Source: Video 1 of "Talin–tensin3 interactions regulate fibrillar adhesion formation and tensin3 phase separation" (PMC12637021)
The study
The authors examine how tensin3, a protein of integrin-based cell–matrix adhesions, interacts with talin, and how this relates to adhesions and to where tensin3 is found in cultured cells.

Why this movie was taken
When tagged tensin3 was expressed in cells, the authors saw it in cell–matrix adhesions and also often in round structures, particularly in the cytoplasm. They filmed living cells to follow the protein over time. The movie shows part of an NIH3T3 mouse fibroblast transiently expressing GFP-tagged tensin3 (green, the only channel), without the talin-binding mutation used elsewhere in the study. No drug treatment is stated. Live cells were plated on fibronectin-coated glass and imaged at 37°C by spinning disk confocal microscopy. Single panel; one frame every 5 s for 5 min 50 s, with a printed clock (min:s). Scale bar 10 µm. The green box is drawn by the authors and marks the area enlarged in a figure of the paper.

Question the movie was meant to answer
How do the GFP-tensin3 structures in a living cell behave over several minutes, in shape, position and number?

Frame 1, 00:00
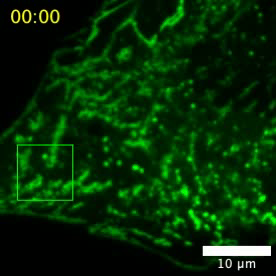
The fibroblast holds its fibronectin substrate through integrins, whose cytoplasmic tails are linked to actin by talin. From other work, tensin3 binds talin, actin and integrin tails, and it becomes enriched as peripheral focal adhesions mature into more central fibrillar adhesions, where integrins drawn inward along actin help assemble fibronectin into fibrils. GFP reports where tensin3 accumulates, but not which partners it binds or whether an adhesion carries force.

At the start, tensin3 is already divided between two kinds of structure. It fills elongated streaks several micrometres long, some near the cell edge and others farther inside, as expected of focal and fibrillar adhesions. It also concentrates in round bodies, roughly 0.5–1 µm across, scattered singly, in pairs and in short rows through the cell interior, crowded among short, irregular adhesions in the close-up. Thin lines of tensin3 follow the cell margin, probably at membrane edges or folds.

The round bodies could be liquid-like condensates, vesicle-associated protein or solid aggregates favoured by overexpression, and some dots may be small adhesions. A still image cannot separate these. Anchored adhesions should hold their place and change slowly, whereas free cytoplasmic bodies should wander; fusion and rounding up would favour a liquid.

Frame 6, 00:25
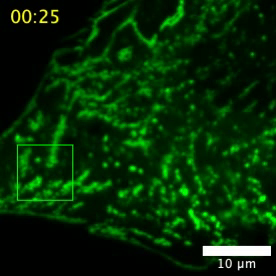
Tensin3 now separates into a fixed and a mobile pool. The long adhesions, including the streak entering the authors' box, keep their position and outline for 25 s, as expected for assemblies anchored to fibronectin through integrins. Beside that streak, a round body stays almost still for about 10 s, then moves roughly 1 µm away from it, toward the cell edge, while remaining compact. A free cytoplasmic body can do this far more easily than an anchored adhesion, so at least this dot is probably not a small adhesion.

Deeper in the cell, several round bodies shift by only a few tenths of a micrometre, and one closely spaced pair becomes more clearly separated, so proximity has not led to fusion here. Such uneven motion could reflect diffusion within a crowded actin network, cytoplasmic flow or transport on a vesicle; one short displacement cannot distinguish them. Mobility alone does not show that the bodies are liquid, since solid aggregates could also wander.

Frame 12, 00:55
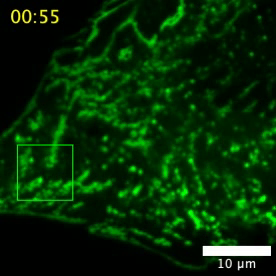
The mobile tensin3 pool keeps rearranging while the adhesion pool stays in place. The round body in the authors' box holds still briefly, moves about 0.6 µm toward the adhesion nearer the cell edge between 00:30 and 00:40, then creeps closer, to about 0.9 µm in all by 00:55. It remains a distinct dot at the adhesion's flank, so the frames show close apposition, not merging. It may be docked by shared binding partners, trapped by local actin, or simply lying close by.

The lower adhesion in the box keeps its outline, but tensin3 at its inner tip sharpens into a compact spot by about 00:40 and stays there. This could be a round body resting on the tip or local enrichment within the adhesion.

Deeper in the cell, one body shifts by almost 1 µm away from its neighbour, while a close pair nearby stays together for 30 s without fusing. This stop-and-go motion fits bodies caged in a crowded cytoplasm or intermittently tethered. The lack of fusion does not exclude a liquid, because their surfaces may not touch.

Farther in, a bright compact body becomes less round and briefly a little dimmer. Deformation, separation of overlapping bodies or a change in focus could each explain this.

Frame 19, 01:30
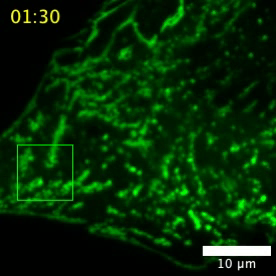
The mobile tensin3 pool now rearranges mainly by regrouping, while the long adhesions and the chain-like one deeper inside keep their position and outline, as expected of integrin-anchored assemblies. Deep in the cell, an irregular cluster of bodies draws out into a narrower, elongated structure by about 01:20 and remains so. Beside a thick, stable adhesion, uneven signal resolves into a bright, compact dot over a similar period and also persists.

The dot's change could be rounding up or coalescence, which would fit a liquid, but bodies sliding past one another or shifting in focus would look similar. I see no clear two-into-one fusion followed by relaxation. A nearby curved row of bodies largely keeps its arrangement, so some bodies are probably tethered together or held by the same local structure.

In the authors' box, the body beside the outer adhesion becomes hard to resolve from it. Overlap or merging could explain this; transfer of tensin3 into the adhesion is not shown.

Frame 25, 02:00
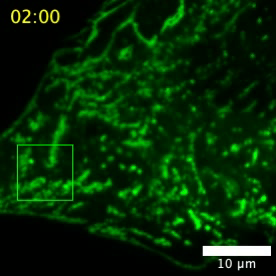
Mobile tensin3 bodies keep separating and realigning, while the integrin-anchored adhesions and the long beaded chain hold their places. Between the chain and the boxed area, a short rod-like group resolves into a row of three dots as its outermost member shifts by slightly under 1 µm. At least part of that rod was therefore probably a set of touching or unresolved bodies rather than one adhesion.

Deeper in the cell, a bright, lumpy cluster becomes angular by about 01:45 and stays so. By 02:00, two closely apposed bodies nearby form one elongated profile, with a third still separate. This could be early fusion, but mere alignment looks the same; a liquid with high surface tension should soon round up, whereas a viscous or tethered body might not.

In the authors' box, a distinct dot is again visible beside the outer adhesion. If it is the earlier body, temporary overlap explains its disappearance better than merging.

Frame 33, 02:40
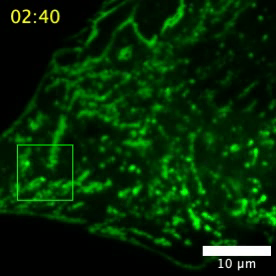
The tensin3 bodies mostly jostle in place over these 40 s, while the long adhesions and the beaded chain hold position, so the split between anchored and mobile pools persists. Deeper in the cell, the elongated profile suspected of being an early fusion has not rounded up. It becomes comma-shaped, with a compact head and a tail bending toward the still separate third body. A low-viscosity droplet of this size, if free, should relax within seconds, so this is more likely a set of touching bodies, a viscous or gel-like body, or one held by the cytoskeleton or a membrane.

In the authors' box, the dot beside the outer adhesion is no longer distinct, and a brighter compact spot now lies within the adhesion's outline. The body has probably moved onto it by about half a micrometre after 02:30. It resolved again after an earlier loss, so overlap remains as plausible as merging. The compact spot at the tip of the lower adhesion stays where it formed.

A hazy tensin3 patch beyond the beaded chain holds until about 02:20 and then begins to dim, so far by only about a tenth.

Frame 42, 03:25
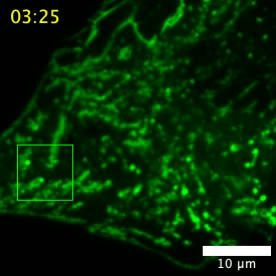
Tensin3 bodies now come into contact without becoming round. Deeper in the cell, the comma's tail reaches the previously separate third body by about 03:00–03:10, and at 03:25 the three form one bent profile with bulbous ends. The link to the third body is only about half as bright as the two ends, so this may be simple contact below the resolution limit, or bodies strung along a membrane or filament. The persistent shape is hard to reconcile with completed fusion of free, low-viscosity droplets.

The nearby angular cluster does the reverse: between about 02:55 and 03:20 the bridge along its side fades and it opens into two roughly parallel bands, so it was probably several pieces held together rather than one fused mass.

The hazy patch beyond the beaded chain keeps dimming, to little more than half its former signal by 03:10. The chain itself loses continuity in its inner half while the half nearer the cell margin persists. Local disassembly, separation of beads or a shift in focus could explain either change. The long adhesions stay put, and the compact spot in the authors' box remains distinct within the outer adhesion, so its tensin3 has not visibly spread through it.

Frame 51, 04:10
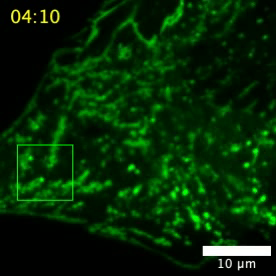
Tensin3 bodies that touched now come apart, so contact between them is reversible. Deeper in the cell, the lower link of the bent three-part profile thins after 03:25 and is lost between about 03:55 and 04:00. The end body is then a separate dot and stays so to 04:10, while the other two keep the comma shape, a bright head with a tail. The three had probably only touched or lain too close to resolve. This argues against completed liquid fusion here, though not against liquid bodies kept apart by a membrane or tether.

In the authors' box, the compact spot leaves the interior of the outer adhesion. A slightly dimmer dot sits at its flank, about 0.7 µm away; if this is the same body, it visited the adhesion without merging. The spot on the tip of the lower adhesion does not move.

Near the beaded chain, a second bright body builds up beside a stable one between 03:30 and 03:50, first elongated, then more compact. Local accumulation, gathering of neighbouring material or movement into focus could explain it. The long adhesions remain anchored.

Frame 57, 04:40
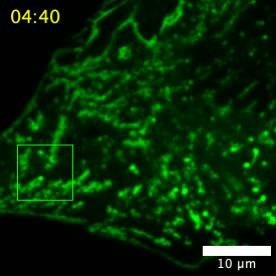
The body in the authors' box leaves the outer adhesion, so its stay there was reversible. Between about 04:15 and 04:25 the tensin3 dot travels roughly 1.7 µm inward, back toward the long streak it set out from, and then pauses between the two adhesions to 04:40. It stays compact. If it is the same body throughout, it has made a round trip without visibly merging. A pause, a quick step and another pause suggest transient tethering or caging followed by diffusion or transport, although the driving force is not visible. The outer adhesion and the shaft of the streak keep their shape, but the streak's inner end does not: from about 04:20 a small dot stands out from it.

Deeper in the cell, a round body beside the thick, stable adhesion becomes hook-shaped at about 04:30 and stays so. It could be stretching along a filament or membrane, or a small neighbour may have lined up against it. In the row between the streak and the cell interior, a bright body and its dimmer neighbour, about 1 µm apart since the start, draw together at about 04:35 into one profile roughly 1.5 µm long. This is the best fusion candidate so far, but earlier contacts reversed.

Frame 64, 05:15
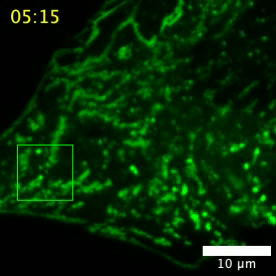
Tensin3 bodies keep making and breaking contacts, but one now becomes compact. Deeper in the cell, the hook beside the thick adhesion persists until about 04:50, then by 05:00 gives way to a compact dot that remains to 05:15. A deformable body released from a tether could round up like this, favouring a liquid, but a neighbour slipping away or out of focus would also remove the hook, so it is not proof.

The pair that drew together stays a single profile, about 1.6 by 0.85 µm, with no further rounding. Closer to the cell centre, a small dot approaches a larger body by about 1 µm and docks as a lobe by 05:00. The two lobes stay distinct for at least 15 s, and the comma-shaped profile also keeps its tail, so contact does not lead to prompt rounding.

In the authors' box, the tensin3 body stays between the two adhesions, shifting only a few tenths of a micrometre, as expected of caging or tethering. The inner end of the long streak is less stable: its terminal dot stretches toward the lower adhesion from about 05:00 and by 05:15 has broken into dimmer dots. The streak's shaft remains anchored. Loss of material from the adhesion tip, or bodies leaving that had rested there, could explain this.

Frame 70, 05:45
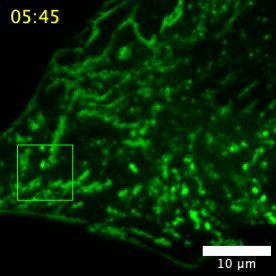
Tensin3 bodies are still moving between anchored adhesions. In the authors' box, the compact spot that has sat on the tip of the lower adhesion since about 00:40 detaches at 05:15–05:25, travels about 1.6 µm in 20 s, and settles beside the inner end of the long streak by 05:35–05:40. The adhesion tip loses this signal while the rest of the adhesion stays, so the spot was probably a separable body resting there. On arrival it meets a small dot hanging from the streak's end; from 05:40 the two are hard to resolve and the body is brighter, as expected of merging or close overlap. Directed transport could explain the trip, but so could diffusion between brief tethers. The body I had been following shifts by about 0.8 µm toward the streak without clear dimming.

Deeper in the cell, the head of the comma-shaped body drifts away from its tail from about 05:35 and dims. The inner half of the beaded chain, broad and hazy at 05:15, narrows into a line with a bright bead. The pair that drew together before 04:40 is still one elongated profile. Over the whole film, adhesion shafts stay put while bodies move, touch and often separate. Complete fusion into a rounder body is not established, so these frames alone do not show that the bodies are liquid.

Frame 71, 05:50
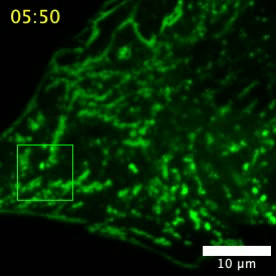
Most tensin3 structures hold their place in these last 5 s: the long adhesions, the pair that remains one elongated profile, and most round bodies rest rather than step, as expected of caging or tethering at this time scale.

The clearest change is deep in the cell, where the comma-shaped body comes apart. What was its tail is now a thin rod, and its dimming head is a separate dot beside the rod's end. The comma was therefore probably a body resting at the end of a filament-like structure, or several touching bodies, rather than one deformed droplet. A round body close by dims sharply, more likely by leaving the confocal plane than by dissolving so quickly. With no later frame, neither change can be confirmed as lasting.

In the authors' box, the newly arrived body stays compact beside the inner end of the long streak and is slightly better separated from it, so it has not visibly merged with the adhesion itself. The first body moves another few tenths of a micrometre toward the streak.

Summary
The fibroblast holds fibronectin through integrins, which talin links to actin. From other work, tensin3 binds talin directly and drives the formation of fibrillar adhesions [PMC9462884]. Here GFP-tensin3 occupies two populations that behave differently. Long adhesions near the edge and farther inside keep their place and most of their outline from 00:00 to 05:50, as expected of anchored assemblies. Round bodies mostly rest, then step by about 1–2 µm in 10–20 s, which suggests caging or intermittent tethering.

In the boxed area, what is probably a single body leaves the long streak by 00:25, reaches the flank of the outer adhesion by 00:55, overlaps it around 02:40–03:25, and moves back inward at 04:15–04:25. A second body, visible as a compact spot on the tip of the lower adhesion from about 00:40, detaches at 05:15–05:25 and stops beside the streak by 05:40. The streak's inner end sheds small dots after 04:20, and the arriving body may join one of them. Deeper in the cell, three bodies form a bent profile by 03:10, but one separates by 04:00 and the rest comes apart by 05:50. Tensin3 bodies thus leave adhesion tips, but exchange of molecules between the two populations is not measured.

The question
The movie answers this partly. Position is clearest: bodies move while adhesion shafts stay (boxed area at 00:00, 03:25, 04:40 and 05:50). Shape is partly answered: bodies form elongated, comma-shaped and hooked profiles, some lasting over a minute, and one hook gives way to a compact dot by 05:00. Contacts form and break (03:10 to 04:00). The best fusion candidate is a pair that draws together at 04:35 and stays one profile to 05:50, about 1.6 by 0.9 µm, without rounding further. In another cell of the same study, two similar bodies become nearly round about 20 s after touching, so fusion here is slower, incomplete or only contact. Number is not resolved, because bodies overlap and leave the confocal plane. Liquid, gel-like and membrane-bound bodies all remain possible from this movie alone.

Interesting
1. Bodies rest on or beside adhesions and leave again, one after more than four minutes on an adhesion tip. Adhesions may capture them, perhaps through shared partners, or the bodies may form there. For the related tensin1, condensates form as adhesions disassemble, and those near adhesions move little [PMC13396368]. The visits are fairly certain, their meaning is not. Fast volumetric imaging with a second adhesion marker, and photoconverting tensin3 in one body, would test docking and exchange.

2. In a row of dots between the long streak and the cell interior, those nearer the streak are distinct at 00:00 but faint by 04:40, while the bright pair in the same row and nearby adhesions stay bright. Bleaching alone is therefore unlikely. The dots may dissolve or move out of focus; I cannot choose. Volumetric imaging with total intensity per body would decide.

3. A tensin3 patch about 2 µm across, near the folds at the cell margin, shows an off-centre dim spot by 00:25 and keeps it, in place, to 05:50. It could be tensin3 around a vesicle, a podosome-like ring or a hollow assembly. The dim spot is likely real, its identity is a guess. Membrane dye, actin labelling and super-resolution or electron microscopy would distinguish these.

